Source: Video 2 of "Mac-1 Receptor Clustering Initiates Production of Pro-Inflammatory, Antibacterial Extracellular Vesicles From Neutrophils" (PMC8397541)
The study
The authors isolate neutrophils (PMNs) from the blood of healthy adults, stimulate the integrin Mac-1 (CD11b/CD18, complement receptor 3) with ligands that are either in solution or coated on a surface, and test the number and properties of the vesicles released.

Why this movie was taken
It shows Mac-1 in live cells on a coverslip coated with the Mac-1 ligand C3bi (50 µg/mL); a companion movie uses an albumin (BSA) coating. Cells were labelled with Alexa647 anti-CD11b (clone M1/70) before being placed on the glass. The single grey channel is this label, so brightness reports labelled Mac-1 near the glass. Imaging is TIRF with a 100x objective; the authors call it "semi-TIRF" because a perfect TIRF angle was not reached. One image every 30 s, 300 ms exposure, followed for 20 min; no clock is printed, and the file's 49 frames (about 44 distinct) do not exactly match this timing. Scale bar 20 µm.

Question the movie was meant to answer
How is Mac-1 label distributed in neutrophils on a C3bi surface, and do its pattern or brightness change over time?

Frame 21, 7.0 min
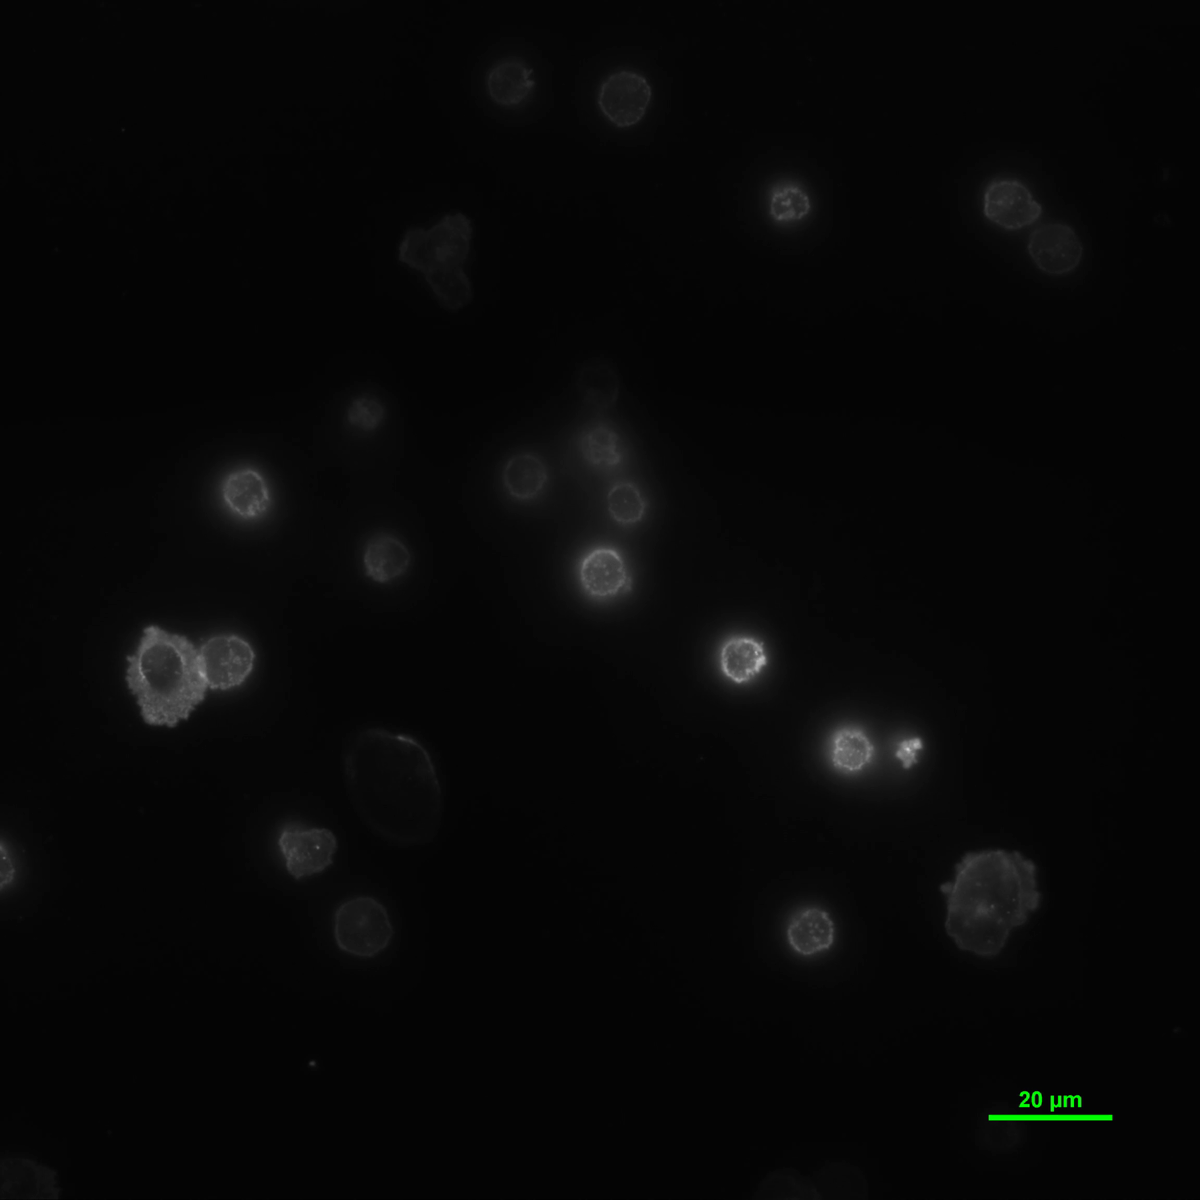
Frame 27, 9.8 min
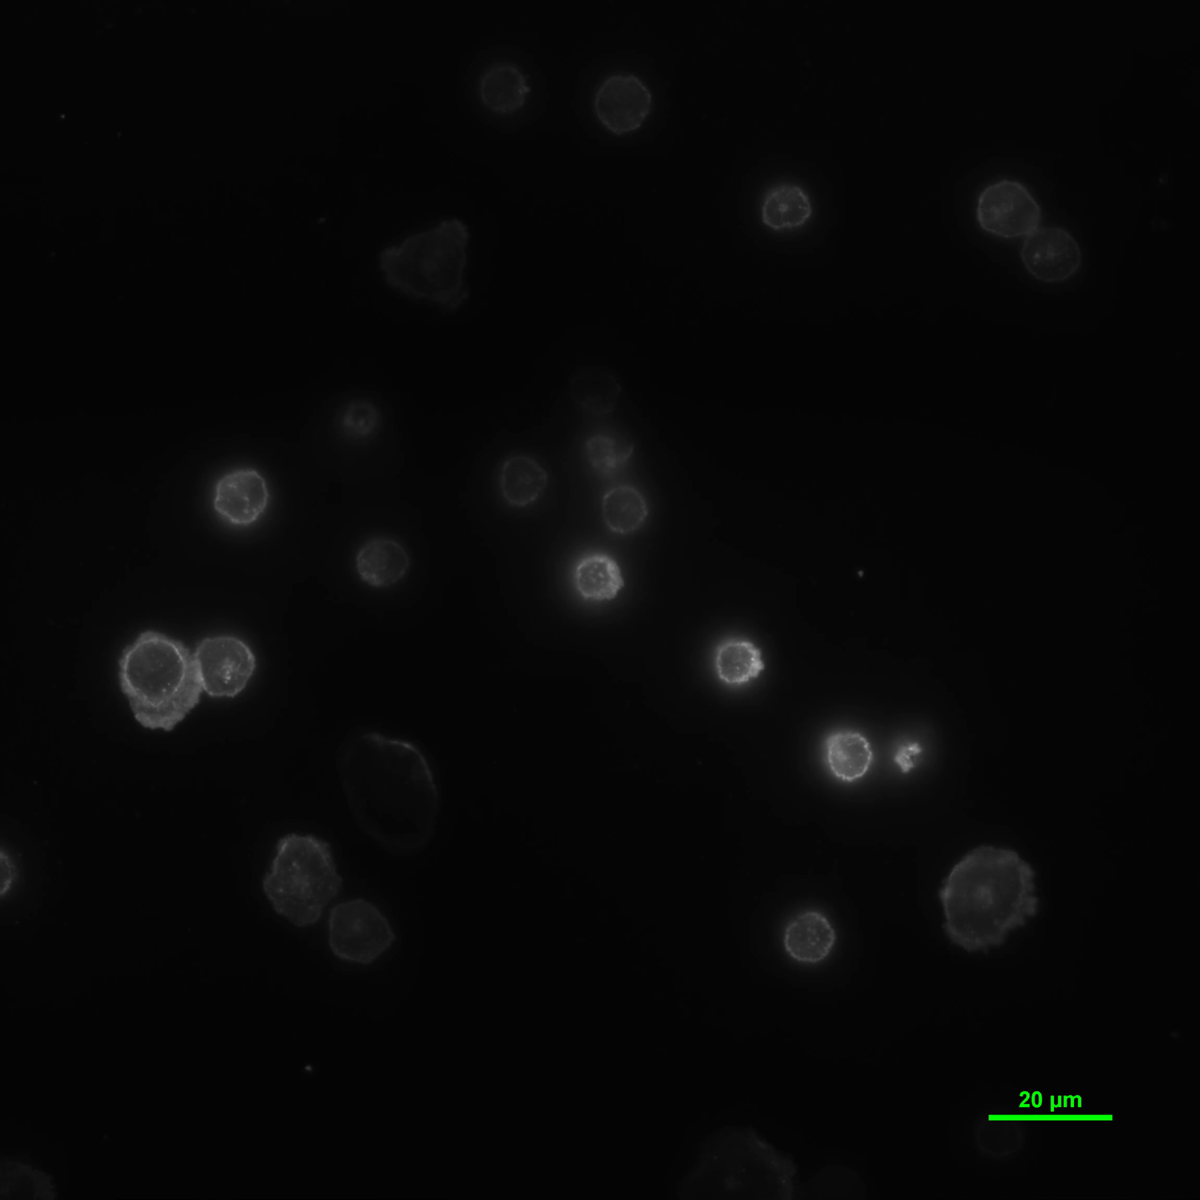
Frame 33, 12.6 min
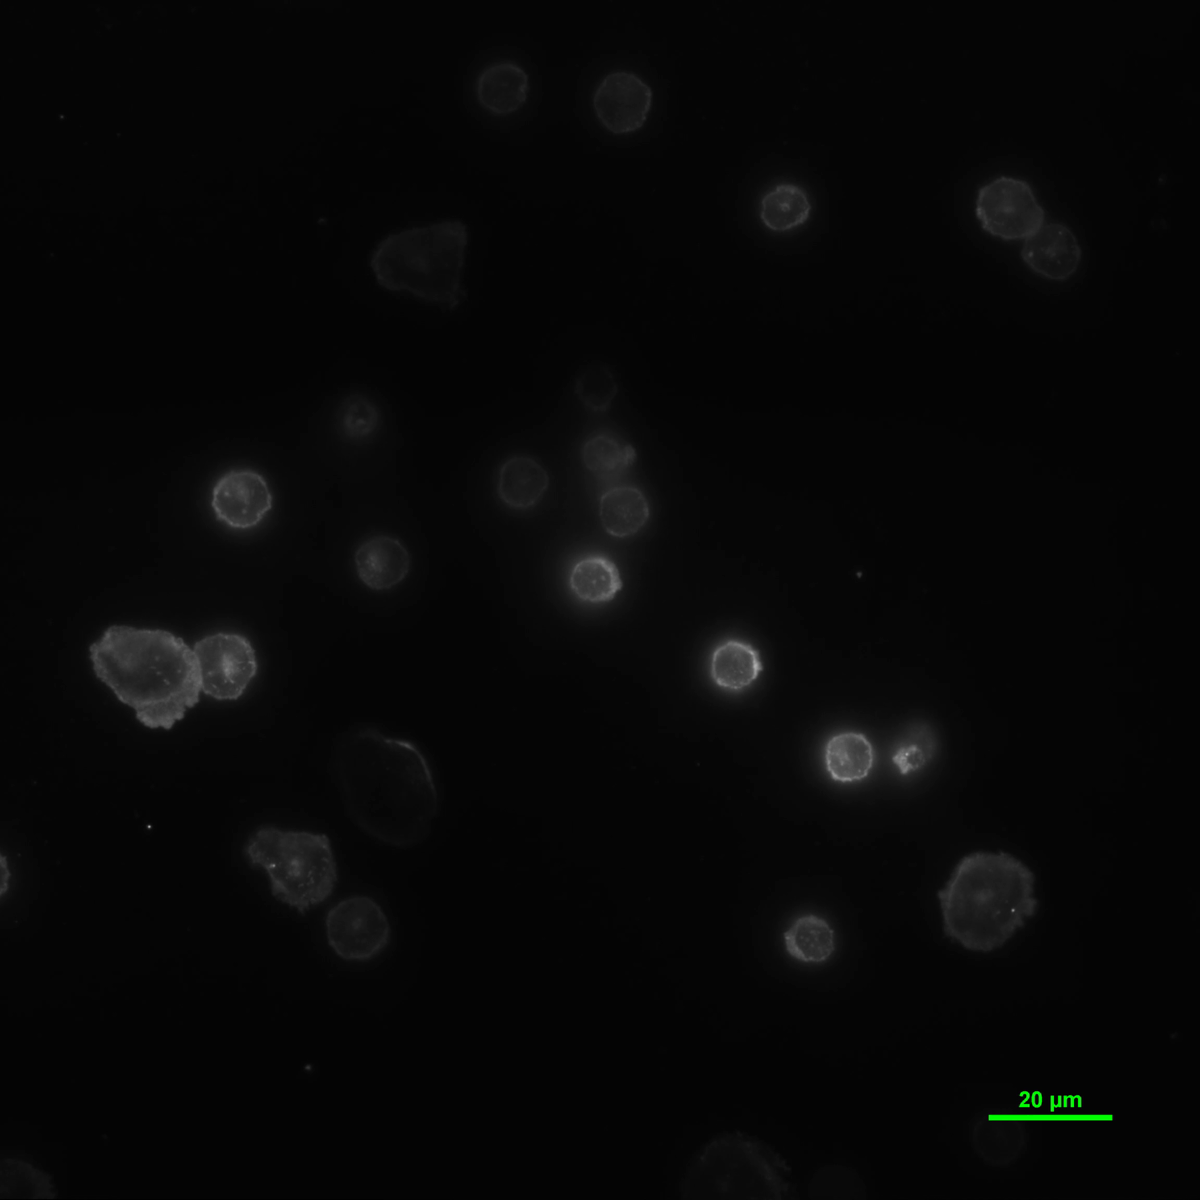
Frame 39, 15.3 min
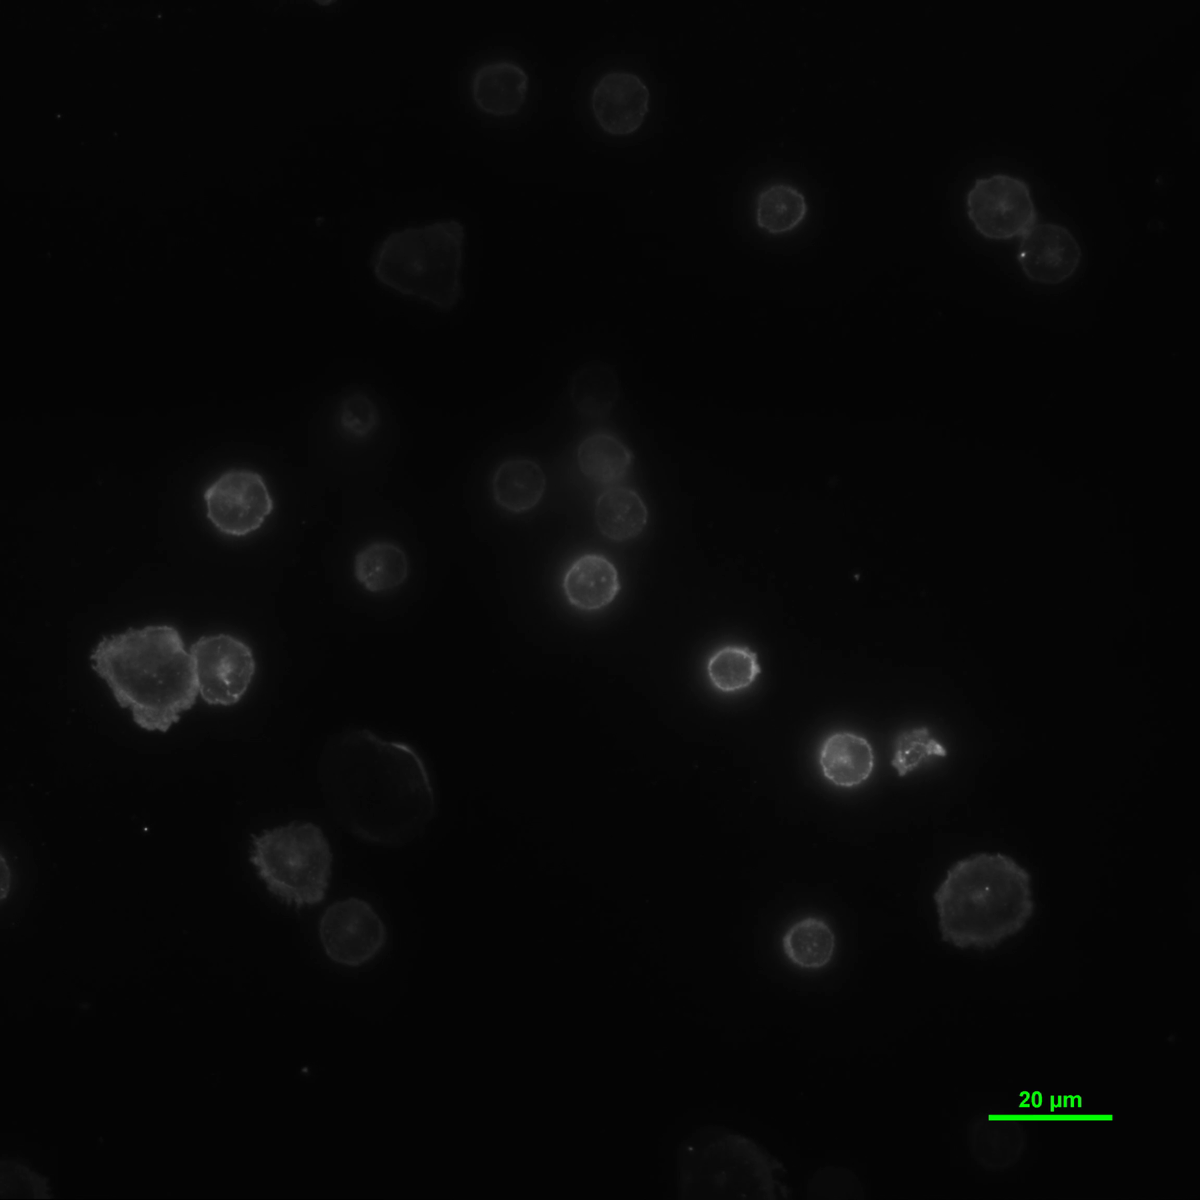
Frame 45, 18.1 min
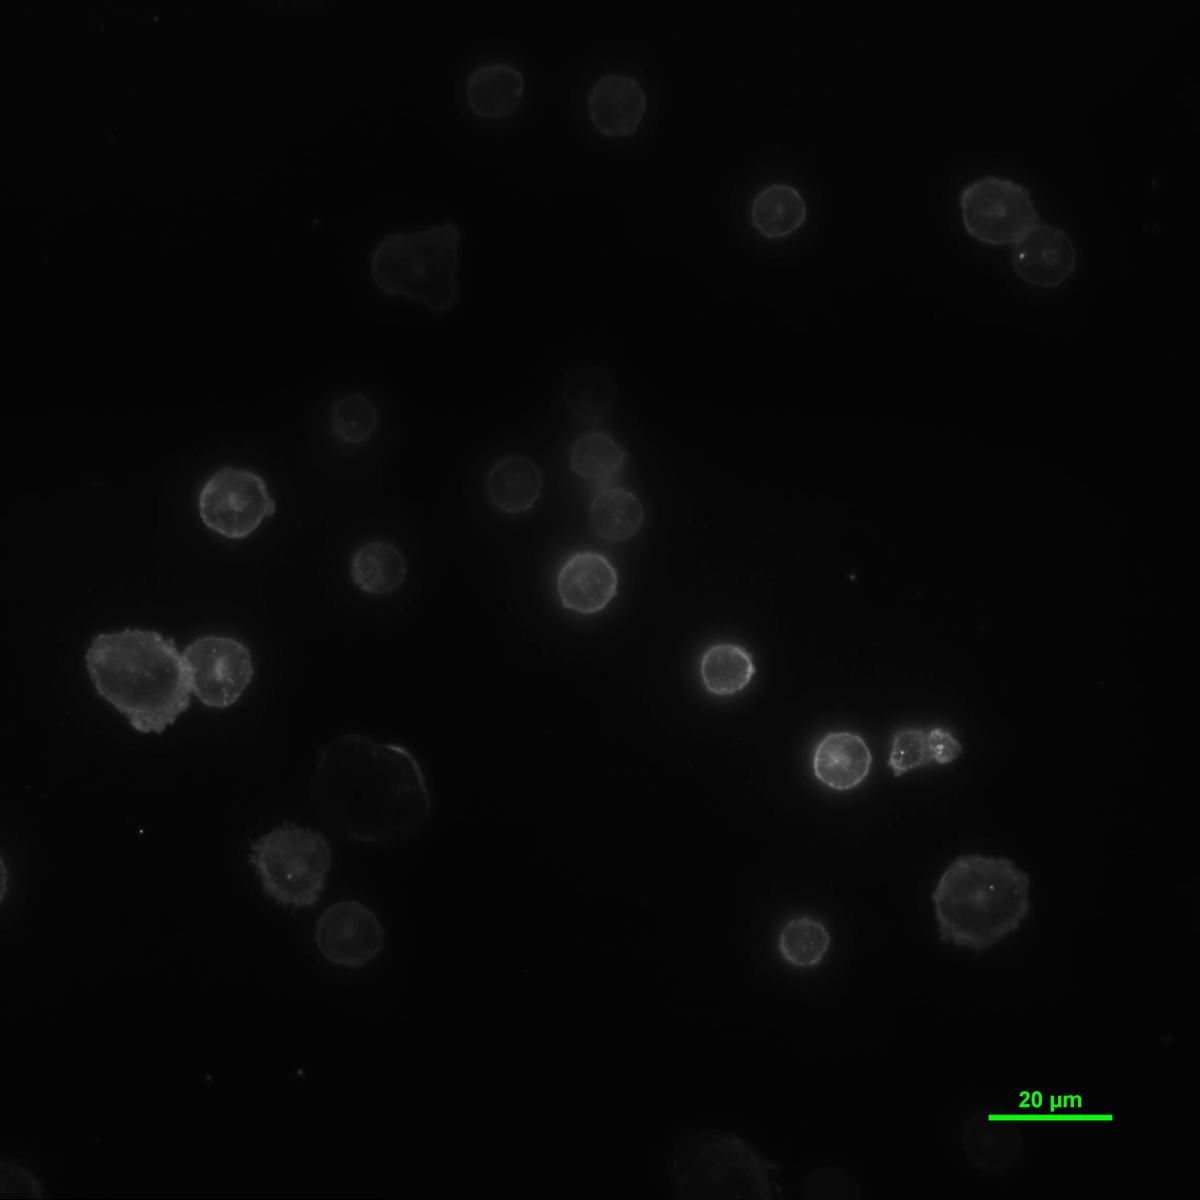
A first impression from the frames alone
A diffuse or bar-shaped central Mac-1 patch develops at different times in different cells, but never in the brightest cell. Seen: the patch is present in the first spreader by 6.5 min, in the round neighbour of the second spreader by 9.8 min (later elongated like a bar), and in other round cells from about 11-16 min. By 20.0 min it is strong and streaky in the central bright cell, while the brightest cell stays even inside its rim. Earlier measurements put it at 1.3-2 times the surroundings. Inference: internalized Mac-1 may gather in a pericentrosomal compartment, perhaps promoted by antibody crosslinking, or central membrane may press down between nuclear lobes. Its appearance in both round and spread cells separates it from spreading. The notes report a similar patch in a cell on BSA, so C3bi is probably not required.

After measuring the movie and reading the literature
Central Mac-1 patch forms in many settling neutrophils
As human neutrophils settle on glass, label for the adhesion receptor Mac-1 comes to form a patch near the cell centre in 9 of 16 measured cells, starting at different times, and also in 2 of 8 cells on plain albumin; whether that label is inside the cell was not tested.

What cannot be decided comes first: nothing in this material separates label inside the cell from label on its surface. There is no quench, membrane dye, organelle marker or Fab control.

What is seen is this. Neutrophils carrying a fluorescent anti-Mac-1 antibody land on C3bi-coated glass and show scattered puncta and a rim. A patch then appears near the middle of many contacts (gallery). With a core-to-ring ratio taken over the last seven frames, 9 of 16 hand-picked cells reach 1.20-1.52, three are intermittent or ambiguous (including the neighbour of the second spreader, whose bar is off centre), and four lack it. It occurs in round and spread cells. In four cells the core-ring difference grows well beyond what non-patch cells show, most in the central bright cell (-2 to 27 grey levels). In four dim cells the growth is within that drift, and in one (R774) the difference falls.

Three statements in the first reading do not hold. Some round cells have the patch early, by frames 16-22. The early brightest cell does lack it, but so do three dimmer cells, and strength is unrelated to brightness (rho -0.03). And it is not separate from spreading: larger contacts have stronger patches (rho 0.59, p 0.016, n=16).

On albumin, 2 of 8 cells have the patch, so C3bi is not required. The two largest albumin cells lack it, so a large contact alone is not sufficient.

Two explanations are close. The antibody was on the cells for 20 min at 37°C and illumination was only semi-TIRF, so internalized receptor in a pericentriolar compartment is plausible (about 45%). The β2 integrin LFA-1 has such a juxtanuclear endosomal pool in T cells (PMC3372505). But the link with contact size also fits flattening that brings central membrane, or an already loaded pool, into view (about 35%). A synapse-like surface cluster, as for Fc receptors (PMC4789268), and membrane folds remain possible.

The source paper prints the end state without describing it: Figure 2B contains these cells and many more with central spots, and Supplementary Figure 2C outlines central spots as 'clusters', while the Discussion speaks of clusters in the membrane. What is left as new is the variable onset of the patch in live cells, in one movie per surface. The practical value is a caution that the cluster metric may include internal receptor. That is untested, and the biology is probably a new case of known integrin trafficking or plain flattening.

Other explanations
(a) Flattening/proximity: central membrane or a pre-existing pool enters the excitation depth as contact grows, about 35%. For: rho 0.59 with contact radius (p 0.016), and small core rise in non-patch cells; on BSA the same trend, rho 0.59, not significant (p 0.13, n=8). Against: the two largest BSA cells lack it (0.96, 0.99; radius 5.1 and 6.1 µm), R774 has a compact spot while its radius is 2.9 µm, and streaks are not expected of a smooth dome. 
(b) Centripetal transport of surface clusters, as for FcγR on fluid bilayers (PMC4789268, opened), about 10%. For: scattered puncta come before the patch. Against: C3bi is adsorbed, patch occurs on BSA; inward motion was not tracked (30 s spacing). 
(c) Surface folds between nuclear lobes, about 8%: cannot be excluded without a membrane dye. 
(d) Bleaching, focus, drift or display, about 2%: absolute core-ring rises strongly in 4 cells while BR, in the same frames, stays below its ring; the published still shows the patch.

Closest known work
Nearest opened: PMC3372505, LFA-1, another β2 integrin, internalized in T cells on ICAM-1, in juxtanuclear EEA1 vesicles, with LFA-1/EEA1 also seen by TIRF near the membrane. Same: β2-integrin pool in a central endosomal region of a leukocyte on a coated surface. Differs: T cells, LFA-1, immunostaining, internalization shown biochemically. Left as new: only the variable onset, in live neutrophils, of a central Mac-1 patch, on C3bi and BSA; the internal location that would make it the same phenomenon is not shown here. 
PMC8397541 (source, opened): prints the 20 min state, does not describe it. 
PMC4789268 (opened): FcγR microclusters move to the contact centre in macrophages; differs in receptor, cell and mobile ligand. 
PMC7930317, PMC6389632, PMC8043047 (opened by keyword): no relevant passage found. 
Lawson & Maxfield 1995 and Pierini 2000 (neutrophil integrin recycling) seen only as references in PMC3372505, not read. Ten searches of open titles and abstracts found no paper on this patch; weak evidence of absence.

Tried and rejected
Threshold segmentation (a check included halo and rim; a check shrank to the patch in N2, CB, R232): discarded for a radial edge fit. A watershed version returned nothing. Single-frame count of 10 cells replaced by the window median, 9 of 16. Brightness as the reason that BR lacks a patch: rejected (rho -0.03). C3bi requirement: rejected by 2 BSA cells. Independence from spreading: not supported (rho 0.59). Peak-minus-base as proof of growth: weakened, because off-centre puncta enter it and it was flat in S1, R583 and R1040 and fell in R774. Width as a marker: rejected (R612 also 2.4 µm). BSA onset times not measured: the file has no distinct acquisition steps above my threshold. Puncta not tracked inward. Cells picked by eye, no blinding, one movie per surface.

